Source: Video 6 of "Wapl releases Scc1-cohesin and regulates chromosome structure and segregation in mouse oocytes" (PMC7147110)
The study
Wapl is known to release cohesin, the ring complex that holds and folds DNA, from chromosomes in somatic cells. The authors delete Wapl in mouse oocytes during their growth phase, after meiotic DNA replication and recombination (floxed alleles, Zp3-Cre), and test what it does in meiosis, alone or together with deletion of the cohesin subunit Scc1.

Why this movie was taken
It shows a Wapl Δ/Δ (single knockout) oocyte, filmed for comparison with floxed control and Wapl Scc1 double-knockout oocytes. Fully grown oocytes were injected with mRNA for H2B-mCherry (magenta, chromosomes) and 2×EGFP-CENP-C (green, centromeres); the drug IBMX, which holds them in prophase I, was washed out 2 h later so that meiosis resumed. The grey layer is probably transmitted light (not stated). Single panel, confocal; stacks of 11 slices 2 µm apart, every 20 min; played at 5 frames/s. No clock or scale bar is visible in the frames supplied.

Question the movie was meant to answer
How do the chromosomes behave and segregate during the first meiotic division in an oocyte without Wapl?

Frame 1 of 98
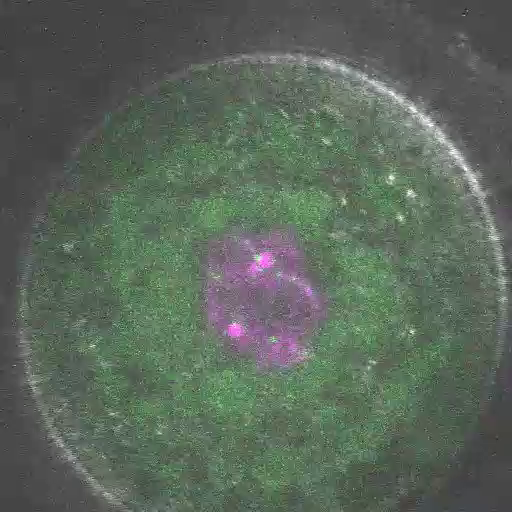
The mouse oocyte is still in prophase I, with its nucleus (the germinal vesicle) apparently intact. H2B-mCherry fills a central compartment from which the cytoplasmic EGFP-CENP-C pool is largely excluded, so the envelope probably still separates the two. Chromatin partly rims a dark, rounded area, most likely the nucleolus. Brighter H2B clumps, with CENP-C foci on or beside some of them, fit clustered pericentromeric heterochromatin. Individual bivalents cannot yet be made out, and the slightly angular nuclear outline alone does not show that breakdown has begun.

Each of the 20 bivalents in a normal mouse oocyte is a pair of recombined homologues, held together by crossovers and by cohesin along the sister arms beyond them. With IBMX removed, cAMP falls and Cdk1 activates, the envelope breaks down, chromosomes condense, and a spindle forms and aligns them. Separase then cleaves Rec8 cohesin on the arms, so homologues part while sister centromeres stay together, and one set leaves in a small polar body.

Wapl releases cohesin without cleaving it. Because it was deleted after replication and recombination, the movie asks whether losing that release during growth affects how bivalents condense, align and separate. H2B will report chromosome shape, and CENP-C where the centromeres go.

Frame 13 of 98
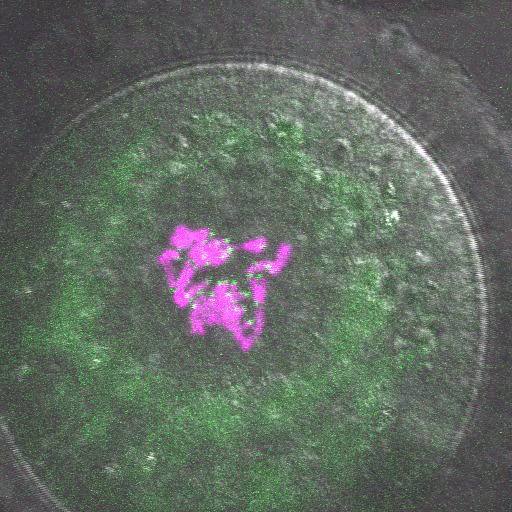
The oocyte has resumed meiosis, and by 2 h it is in prometaphase I with condensed chromosomes not yet aligned. The nucleus and its nucleolus-like rim persist to 40 min. By 1 h the sharp nuclear compartment is gone and H2B has gathered into coarse clumps, so germinal vesicle breakdown fell in that 20 min gap, presumably driven by Cdk1. Condensation follows quickly: chromatin is compact by 1 h 20 min, and over the next 40 min the mass opens out and elongated arms emerge.

Many CENP-C foci now line the inner faces of the chromatin while arms point outward. That fits the ring-like prometaphase arrangement known in normal mouse oocytes, where chromosomes spread around a forming spindle. A surrounding zone poor in the cytoplasmic EGFP signal probably marks that spindle region, though microtubules are unlabelled.

Loss of Wapl therefore does not block breakdown or condensation. Some arms look long and thread-like. Chromosomes of a floxed control oocyte look stubbier about 1 h after breakdown, but overlap hides single bivalents here, so this is only a hint of altered chromosome shape.

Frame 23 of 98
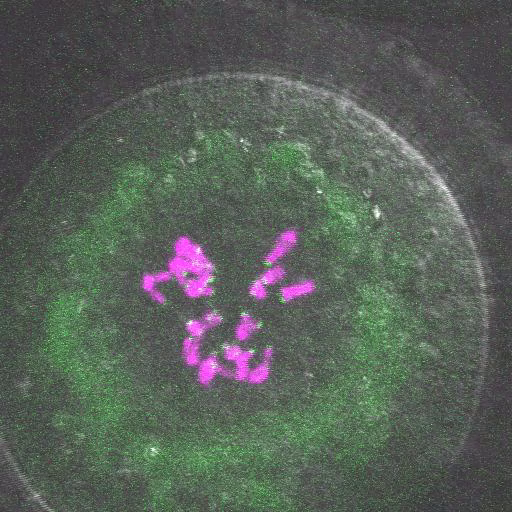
By 3 h 40 min the oocyte is still in prometaphase I. Over the past 1 h 40 min its chromosomes have moved slowly apart, turning a tangled mass into largely separate bodies around an open centre and spreading about a third wider. Condensation also continues: a thin strand stretched toward the centre becomes a short, thick rod, so the earlier thread-like look was at least partly a passing stage.

Many CENP-C foci still face inward while arms point out, and some V- or U-shaped bodies carry foci near both tips. Mouse centromeres lie at chromosome ends, so these are probably bivalents joined by a distal crossover, meaning those homologues remain linked.

Outward forces from a growing spindle probably drive the spreading, as in normal oocytes. No edge-on plate has formed, but a spindle seen end-on would also show a ring, so the arrangement alone does not establish failed alignment. Anaphase has not begun.

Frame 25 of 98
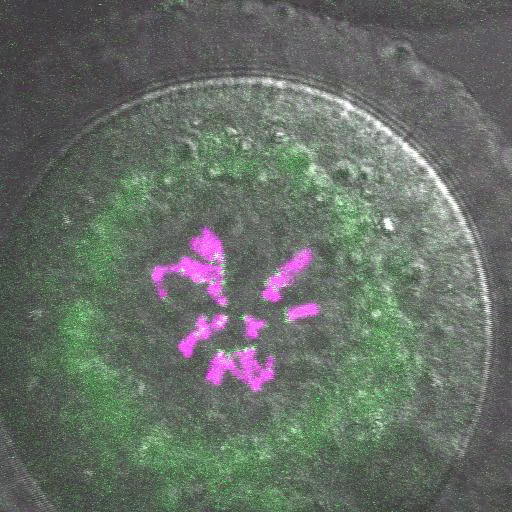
By 4 h the oocyte is still in prometaphase I, but its chromosomes have become more clearly radial. The tangle beside the open centre has drawn out into a fan whose CENP-C foci lie along one inner edge. In the group opposite, foci now form a nearly continuous inner row, and a body that had lain partly along the ring now points outward. Centromeres are therefore settling on a shared inner surface, probably as kinetochores engage microtubules on the side of the spindle while arms are pushed outward.

Not every chromosome lies the same way. The hooked body at the outer edge is bent, with its apex outward and a CENP-C focus at its free tip, while its other limb runs into the fan. It is probably one V-shaped bivalent with a centromere at each end, its second tip hidden by overlap. A short rod elsewhere barely changes, its foci still at the inner end.

No chromosome set moves apart from another, so anaphase has not started, and alignment along the spindle axis remains unresolved from this view.

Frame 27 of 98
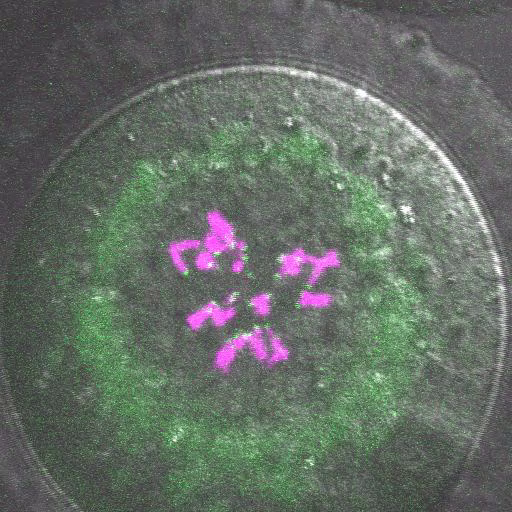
The oocyte remains in prometaphase I at 4 h 20 min, with individual chromosomes turning and shifting inside a ring that does not widen overall. The long rod with CENP-C at its inner end is now a compact body beside the foci and a forked body reaching outward. One fork arm bends toward the neighbouring short rod, with a focus near its tip. The fan has loosened into rounder pieces. Such reshaping most likely reflects bivalents rotating as kinetochore attachments are made and lost, although chromosomes moving between depths could contribute.

The hooked body now looks like a nearly separate V, its apex outward. One limb, tipped by CENP-C, lies along the ring and the other points toward the fan, which supports a single bent bivalent rather than a chromosome tethered to its neighbours.

No coordinated parting of homologues is visible. Only about 3.5 h have passed since nuclear breakdown, whereas normal mouse oocytes often take 7–9 h to reach anaphase I, so none is expected yet.

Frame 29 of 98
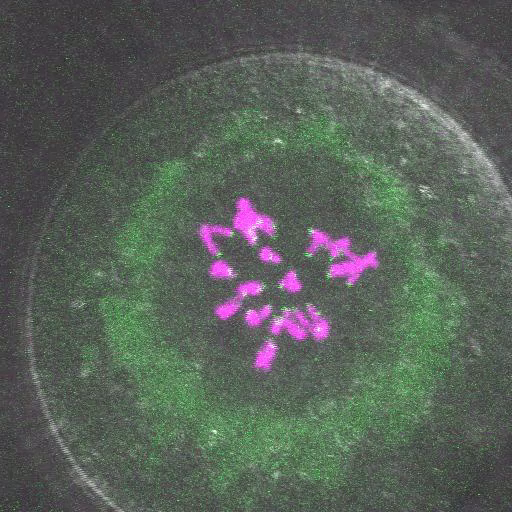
The oocyte is still in prometaphase I at 4 h 40 min, and its bivalents keep turning and separating from their neighbours without forming a plate. Beyond a drift of the whole cell, the chromosome ring scarcely widens. The V-shaped body now stands clear, its apex outward and CENP-C at both tips. It is probably one intact bivalent held near the apex by a distal crossover and arm cohesion.

Elsewhere, the compact body opens into a fork with two inward foci, while the short rod now overlaps its forked neighbour. A rod leaves the lower cluster and lies farther out, CENP-C at its inner end. Such shifts probably reflect unsettled kinetochore attachments. Two lobes joined by a thin chromatin neck could be one stretched bivalent or two touching chromosomes.

Rods with CENP-C at one end could be bivalents seen in projection or separated homologues; these frames cannot decide. No coordinated anaphase is visible.

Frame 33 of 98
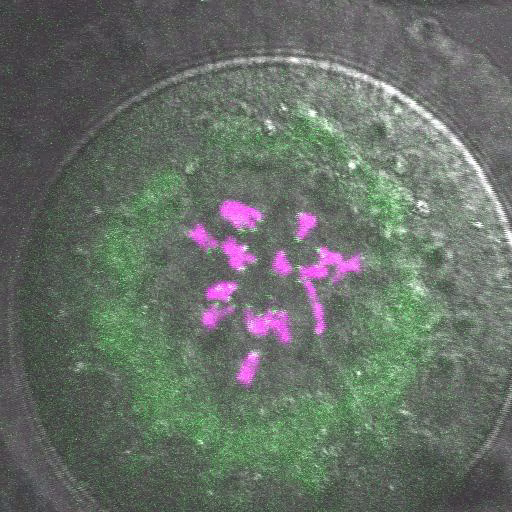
The oocyte is still in prometaphase I at 5 h 20 min, roughly 4.5 h after nuclear breakdown, and its bivalents keep reorienting without forming a recognisable plate or parting in a coordinated way. This is still well before the usual window for anaphase I, so it does not suggest a delay.

The V-shaped body appears to close into a short rod with CENP-C at its inner end. If it is the same body, an intact bivalent can look like a rod, so one-ended rods need not be separated homologues. The two-lobed body loses its neck and shortens into a wedge, which argues against a lasting connection.

In contrast, a body in the lower cluster becomes a thin, long rod with clear CENP-C at its inner end, perhaps a much fainter focus near its outer tip, and its inner end now touches the neighbouring group. It may be a bivalent rotating into view, or one being stretched as its two kinetochores are drawn apart. Neighbours also disentangle: the former fan becomes two bodies, both with inward foci. Kinetochores probably continue adjusting their microtubule attachments, although the unlabelled spindle leaves this indirect.

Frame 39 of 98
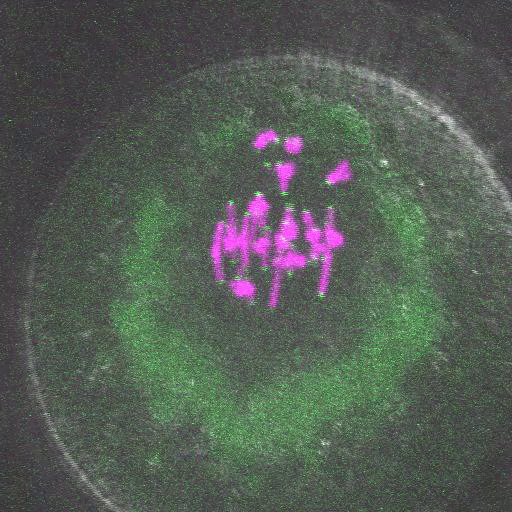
By 6 h 20 min the oocyte has brought many bivalents into a loose metaphase-like band, their long axes parallel and probably aligned with the spindle. Several stretch into slim bodies with CENP-C toward opposite ends, as expected when homologous kinetochores are pulled toward opposite poles while the homologues stay linked.

Chromosomes shifted little until 5 h 40 min, then were elongated by 6 h and more orderly 20 min later. In other mouse oocytes a round prometaphase spindle elongates at this stage and stretches the bivalents (PMC12457643), which would account for the switch here; the spindle turning from end-on to side-on may also contribute, so alignment in the earlier ring may have been underestimated.

Congression is incomplete: four bodies lie off the band toward the nearer cortex, some of them newly seen there. They could be polar, unaligned bivalents or prematurely separated homologues; their few CENP-C foci cannot decide. Chromosomes and the EGFP-poor zone also sit nearer that cortex, perhaps through early spindle migration. Chromatin still spans the band, so coordinated anaphase is not evident.

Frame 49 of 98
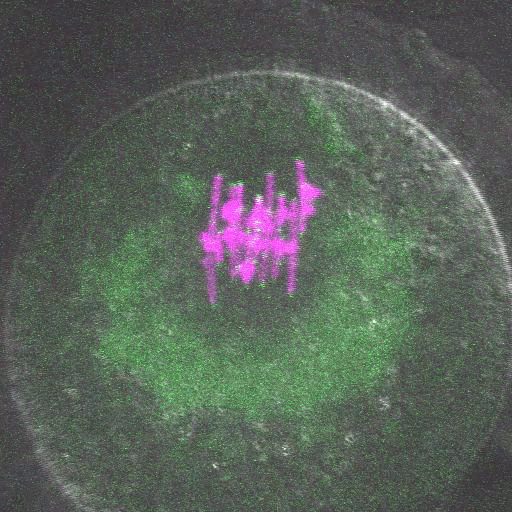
The oocyte is completing congression and biorientation while it stays in metaphase I. By 6 h 40 min some of the off-band bodies had moved toward the band. Only a curved rod remained clearly outside at 7 h, and by 7 h 20 min none did on that side. Kinetochores probably captured microtubules from the opposite pole and pulled these stragglers in. Their incorporation favours unaligned bivalents over prematurely separated homologues, without excluding the latter.

At 8 h many slim bodies lie parallel with CENP-C at opposite ends, some with a bulge to one side, as expected of bivalents stretched between poles but held at a crossover. The longest span about a quarter of the oocyte's diameter, against roughly a tenth for elongated bivalents in a floxed control, although two overlapping bivalents could add to this. Chromosomes without Wapl may therefore yield more under spindle pull. The band and its EGFP-poor zone are somewhat closer to the nearer cortex, consistent with spindle migration.

Homologues have not parted about 7 h after nuclear breakdown. That lies within the usual window, so it is no sign of delay or of prolonged checkpoint restraint.

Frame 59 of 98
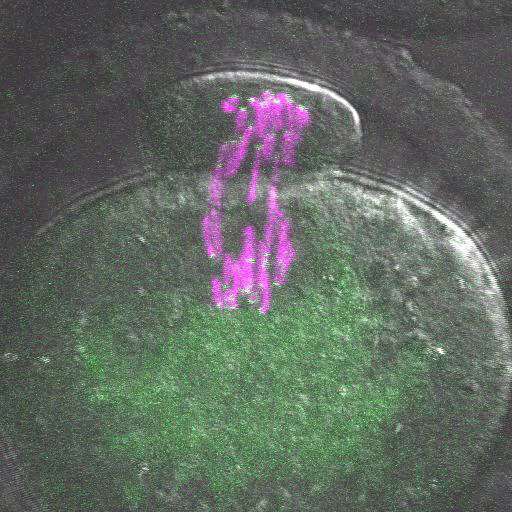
The oocyte has entered anaphase I: homologue groups have parted, one into a budding polar body, but the separation is not clean. Until 9 h 20 min bivalents stayed stretched between poles. At 9 h one bulged bivalent had shifted toward the inner pole, then returned by the next image, so kinetochore forces were still rebalancing. Within the following 20 min the chromosomes split and the cortex bulged outward, as expected once APC/C-Cdc20 activates separase and the anaphase spindle pushes against actomyosin cortex.

Many CENP-C foci lead toward opposite poles with arms trailing, so kinetochores are pulling. Other foci sit well behind the leaders in both groups, one near the polar-body neck, so some whole chromosomes lag. Long chromatin strands also join the groups, at least two extending into or across the neck. These may be homologues still held by uncleaved arm cohesin or entangled DNA, and they may yet resolve. In two floxed control oocytes the sets already have a chromatin-free space between them when first seen apart, which makes excess cohesin left by Wapl loss a reasonable explanation, though cohesin is not imaged. Anaphase came about 8.5–9 h after nuclear breakdown, within the usual window; cytokinesis appears incomplete.

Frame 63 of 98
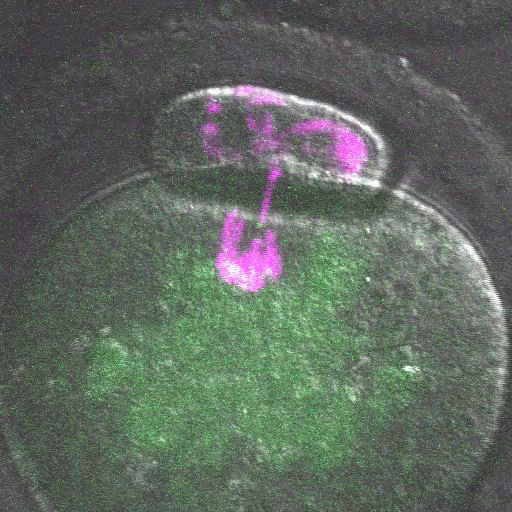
The oocyte is finishing anaphase I and most of cytokinesis, but at least one chromatin strand stays caught between oocyte and polar body. By 10 h an EGFP-poor gap with bright edges separates the two, probably the cleft left by furrow ingression, although an organelle-poor spindle midzone, or the polar body pressing into the oocyte, could look similar. Most lagging chromatin has cleared: the strand on one side has withdrawn into the oocyte set as trailing arms. The remaining strand linked both groups at 10 h; by 10 h 20 min it has thinned, and its oocyte end seems detached, with a possible CENP-C focus there. It could be a lagging chromosome or a stretched bridge kept by uncleaved cohesin or entangled DNA. Not every link seen earlier was therefore lasting.

Retained chromosomes stay condensed, CENP-C clustered at their inner face, fitting direct passage toward meiosis II. Polar-body chromatin instead scatters into patches and a smooth arc, with no clear foci, perhaps through decondensation or early degeneration.

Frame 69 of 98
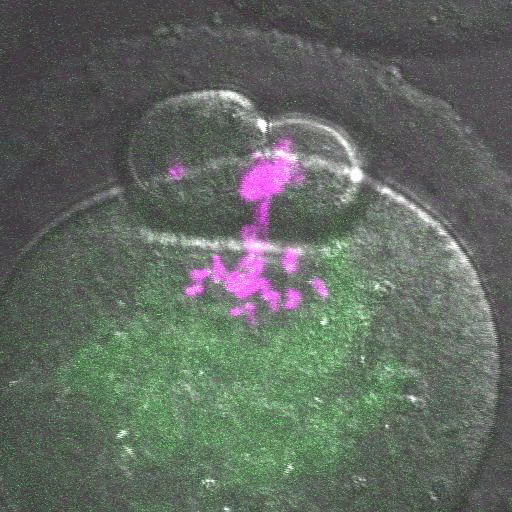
The oocyte's retained chromosomes are breaking up their compact anaphase cluster and dispersing, while chromatin still ties them to the polar body. The cluster stays tight at 10 h 40 min, loosens at its edges by 11 h, and by 11 h 20 min throws off several short, condensed bodies. A new meiosis II spindle is probably capturing them, as in prometaphase II. Whether they are sister pairs or single chromatids cannot be resolved, so premature loss of sister cohesion remains possible.

The polar-body chromatin does the reverse, gathering from patches into a dense mass over the neck, which argues against degeneration. The strand looked interrupted at 10 h 40 min but is continuous by 11 h and thick by 11 h 20 min, so my earlier "detached" end probably was not a real break. The mass now extends into the EGFP-poor gap, which suggests polar-body cytoplasm pressed into the oocyte, or spindle remnant, rather than an open cleft. Abscission may therefore be blocked by trapped DNA, perhaps with both sets sharing microtubules. The polar body also becomes two-lobed, probably through cortical contraction.

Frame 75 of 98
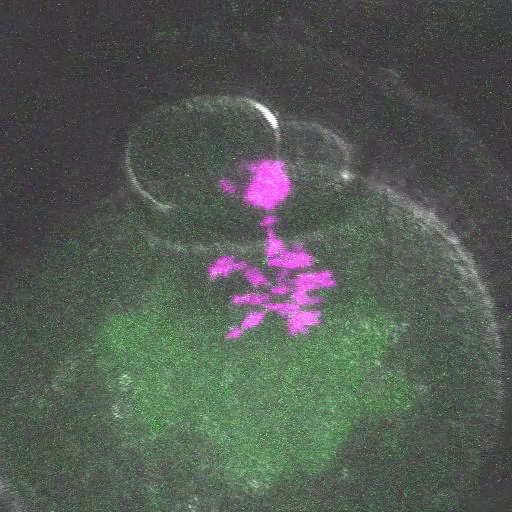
The oocyte has moved from dispersal to what looks like congression on a meiosis II spindle. By 11 h 40 min its condensed chromosomes have spread sideways beneath the polar body. By 12 h several are elongated and parallel, and by 12 h 20 min many form a loose stack running inward from the cortex, their long axes roughly parallel to it. This fits stretching along a spindle lying beneath the cortex, in the EGFP-poor zone. Such tension would require linked partners, which favours at least some intact sister pairs or unsegregated bivalents over wholesale loss of cohesion. CENP-C foci are too indistinct to tell which.

The strand to the polar body thins and looks interrupted by 12 h, leaving a small chromatin body between the sets. At 12 h 20 min a tapering thread nearly reaches it, so a fine connection may persist. The polar-body chromatin rounds into a dense mass and a stray fragment draws closer, perhaps through clumping or shared microtubules.

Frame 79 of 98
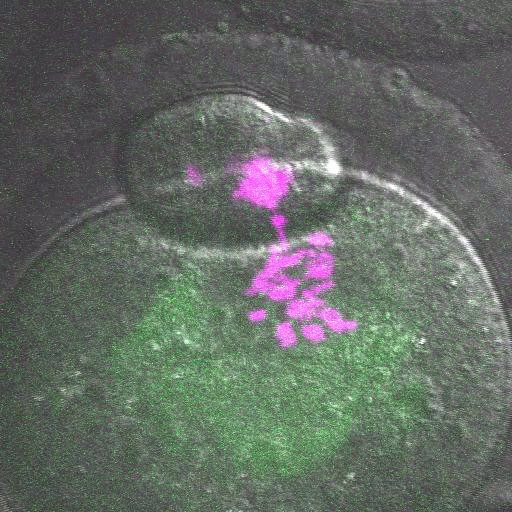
The oocyte has not settled into a stable metaphase II plate. Its long, parallel chromosomes first draw into a narrower, less orderly stack, then become mostly shorter, rounder bodies, with several lying apart at the inner end. Kinetochores have probably lost some tension or changed attachments, though spindle rotation could foreshorten linked sisters. This weakens the earlier reading of congression, and CENP-C remains too indistinct to tell sister pairs from single chromatids.

The chromatin tether persists more than 3 h after anaphase began: its bead now sits on a clear thread that reaches the retained chromosomes and nearly or just touches the polar-body mass. The earlier gap was therefore probably not a lasting break, and entangled DNA or residual cohesin may still hold the two sets together. The stray fragment moves away from the mass, and the polar body's two lobes merge into one dome, suggesting cortical relaxation.

In a floxed control about 3 h after its anaphase, the retained chromosomes already sit in a compact group with no tether, so both features here look unusual, although one oocyte of each kind cannot prove a genotype effect.

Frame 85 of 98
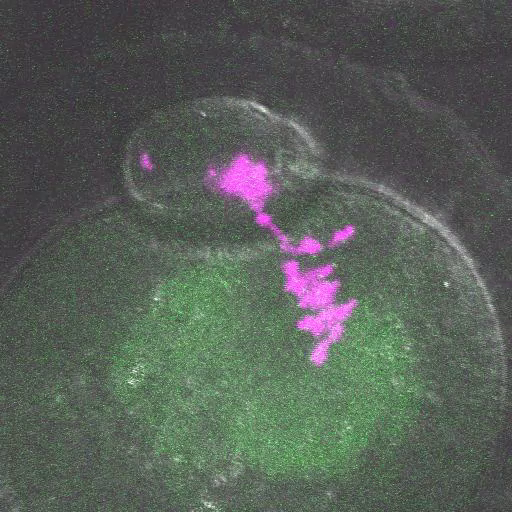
The oocyte is drawing its retained chromosomes into a narrower column, while one strand of chromatin still holds it to the polar body. Several outliers at the inner end approach or join the column, and by the current frame many bodies slant across it in parallel. This fits renewed congression on a meiosis II spindle lying along the cortex, with its plate seen edge-on. The rounder shapes noted before were therefore probably partly foreshortened or transient, though the column remains ragged and CENP-C cannot confirm biorientation.

The tether now joins the polar-body mass through its bead to a chromosome nearest the neck. That rod first lies sideways, then becomes two bodies as a gap opens between it and the column. It may be one chromosome trapped by entangled DNA or uncleaved cohesin and unable to align; the split could be sisters parting or two overlapping chromosomes separating. The mass tapers toward the thread, suggesting tension, whereas the stray fragment drifts away, apparently untethered.

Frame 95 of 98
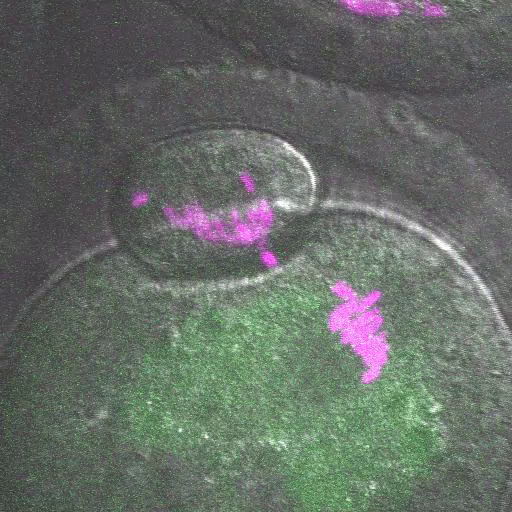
The tether joining the oocyte's chromosomes to the polar body has probably parted, and the freed chromosomes have gathered into a more compact metaphase II-like plate. The rod at the neck first stretched into a continuous thread; a gap then opened beside the bead, leaving the bead with the polar-body mass while the oocyte end shortened into the column. This recoil suggests tension was released as entangled DNA, residual cohesin or the chromatin itself gave way. The gap then widened as the column moved away from the neck, making another out-of-focus "break" less likely. Abscission, which I suggested might be blocked, may now be possible, but its completion is unproven.

Two bodies briefly flanked the column, then were no longer separate, probably because kinetochores drew them in. Their identity as sister pairs or single chromatids remains unclear without distinct CENP-C. No anaphase II is visible, as expected of metaphase II arrest.

The polar-body chromatin spreads into an arc and releases a second fragment, suggesting disorganisation.

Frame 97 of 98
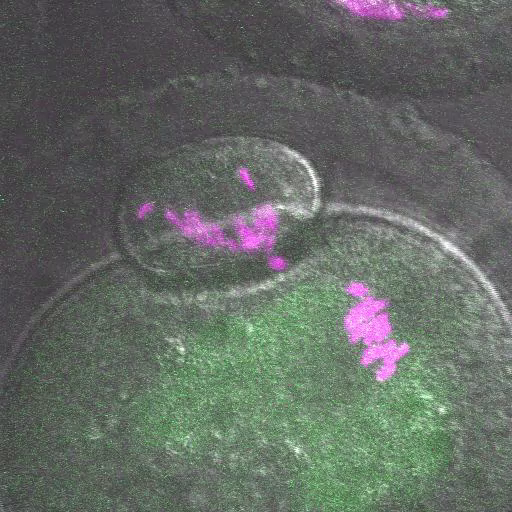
The oocyte is holding its retained chromosomes in a metaphase II-like state, with no sign of anaphase II, which fits arrest with APC/C inhibited (by Emi2, in other vertebrate oocytes; PMC11811201). The column still moves internally: one side projection folds in, another emerges near the inner end, and a narrow cleft opens between two parts. Kinetochores are probably still adjusting attachments, so the plate is less settled than "compact" implied.

The bead stays with the polar-body chromatin and the gap to the column hardly changes, still about an eighth of the oocyte's diameter and free of H2B signal, supporting a lasting break. DNA too thin for H2B to report, or a membrane or spindle remnant, could still cross it, so complete separation remains unproven. Polar-body chromatin stays disorganised.

By this point, 16 h, the oocyte is more than 6 h past an anaphase I that came within the usual window, so timing is not its obvious fault. The persistent chromatin bridge remains the clearest defect. Floxed control oocytes separated their sets without one, which makes a link to Wapl loss plausible, though one oocyte cannot establish it.

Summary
The oocyte left prophase I, separated its homologues into a polar body and entered a metaphase II-like state over 16 h. (Each image is stored twice in the file, so 20 min passes per pair of frames.) The nucleus broke down between 40 min and 1 h, and chromosomes condensed. Bivalents spread into a ring with most centromeres inward, then between 5 h 40 min and 6 h 20 min formed a loose band. Stragglers joined by 7 h 20 min. Bivalents stretched with CENP-C toward opposite ends, as expected when opposed kinetochores pull on homologues still linked by crossovers and arm cohesion. Homologues parted between 9 h 20 min and 9 h 40 min, presumably after separase activation, but some centromeres lagged and long chromatin strands trailed between the sets. One tether persisted while retained chromosomes dispersed and congressed again, then probably parted between 14 h 20 min and 14 h 40 min, about 5 h after anaphase. No anaphase II followed. Spindle, cohesin and separase activity were not imaged.

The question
The movie answers this partly. Without Wapl, this oocyte condenses its chromosomes, captures most or all of them in a loose metaphase I band (frames 39–49) and undergoes anaphase I with polar body formation (frame 59). Anaphase is not late: it comes about 8.5–9 h after nuclear breakdown, against about 9 h in a floxed control. Segregation is not clean: lagging centromeres and strands lie between the sets, and one tether stays visible through frame 87, first looking broken at frame 89. In the two floxed control movies and the Wapl Scc1 double-knockout movie, the sets have a chromatin-free space between them when first seen apart. The other two Wapl Δ/Δ movies also show lagging or stretched chromatin, but their sets clear within about 40 min, so a tether lasting hours is the extreme case among these. This comparison supports a Wapl-dependent defect that needs Scc1, although one to three oocytes per genotype cannot establish its frequency. Residual arm cohesion fits but was not shown; DNA entanglement fits equally. A weakened spindle checkpoint, reported through loss of Bub3 after Wapl depletion in mouse oocytes (PMC8054420), could contribute, though the stragglers here joined the band before anaphase. Neither chromosome counts nor sister-pair integrity can be read from frame 97.

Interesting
1. The tether outlasted anaphase by about 5 h, then seemed to recoil, leaving a bead with the polar-body chromatin. It could be uncleaved cohesin or catenated DNA; I am fairly sure of the tether, less of complete separation after its breakage. Compare its frequency across many control and double-knockout oocytes, inject mRNA for TEV protease into Wapl Δ/Δ oocytes with TEV-cleavable Rec8 or Scc1, and look for PICH-coated ultrafine threads.

2. Some metaphase I bivalents were very long and slender with side bulges (frame 49), spanning up to about a quarter of the oocyte's diameter, against roughly a tenth for elongated bivalents in a floxed control. Altered chromatin compliance or distal crossovers could explain this, and overlapping bodies may exaggerate it. The shape is clear; how general it is remains uncertain. Measure bivalent length with centromere spacing, with and without nocodazole, in all genotypes, and map crossovers with MLH1.

3. Polar-body chromatin spread into an arc with separate fragments, while retained chromosomes stayed compact (frame 97). Fragments could be untethered chromosomes, broken DNA or early degeneration. Polar-body chromatin also scatters or fades in floxed controls, so this may not be specific to Wapl loss. Test with centromere and γH2AX staining, chromosome counts and a larger set of control polar bodies.

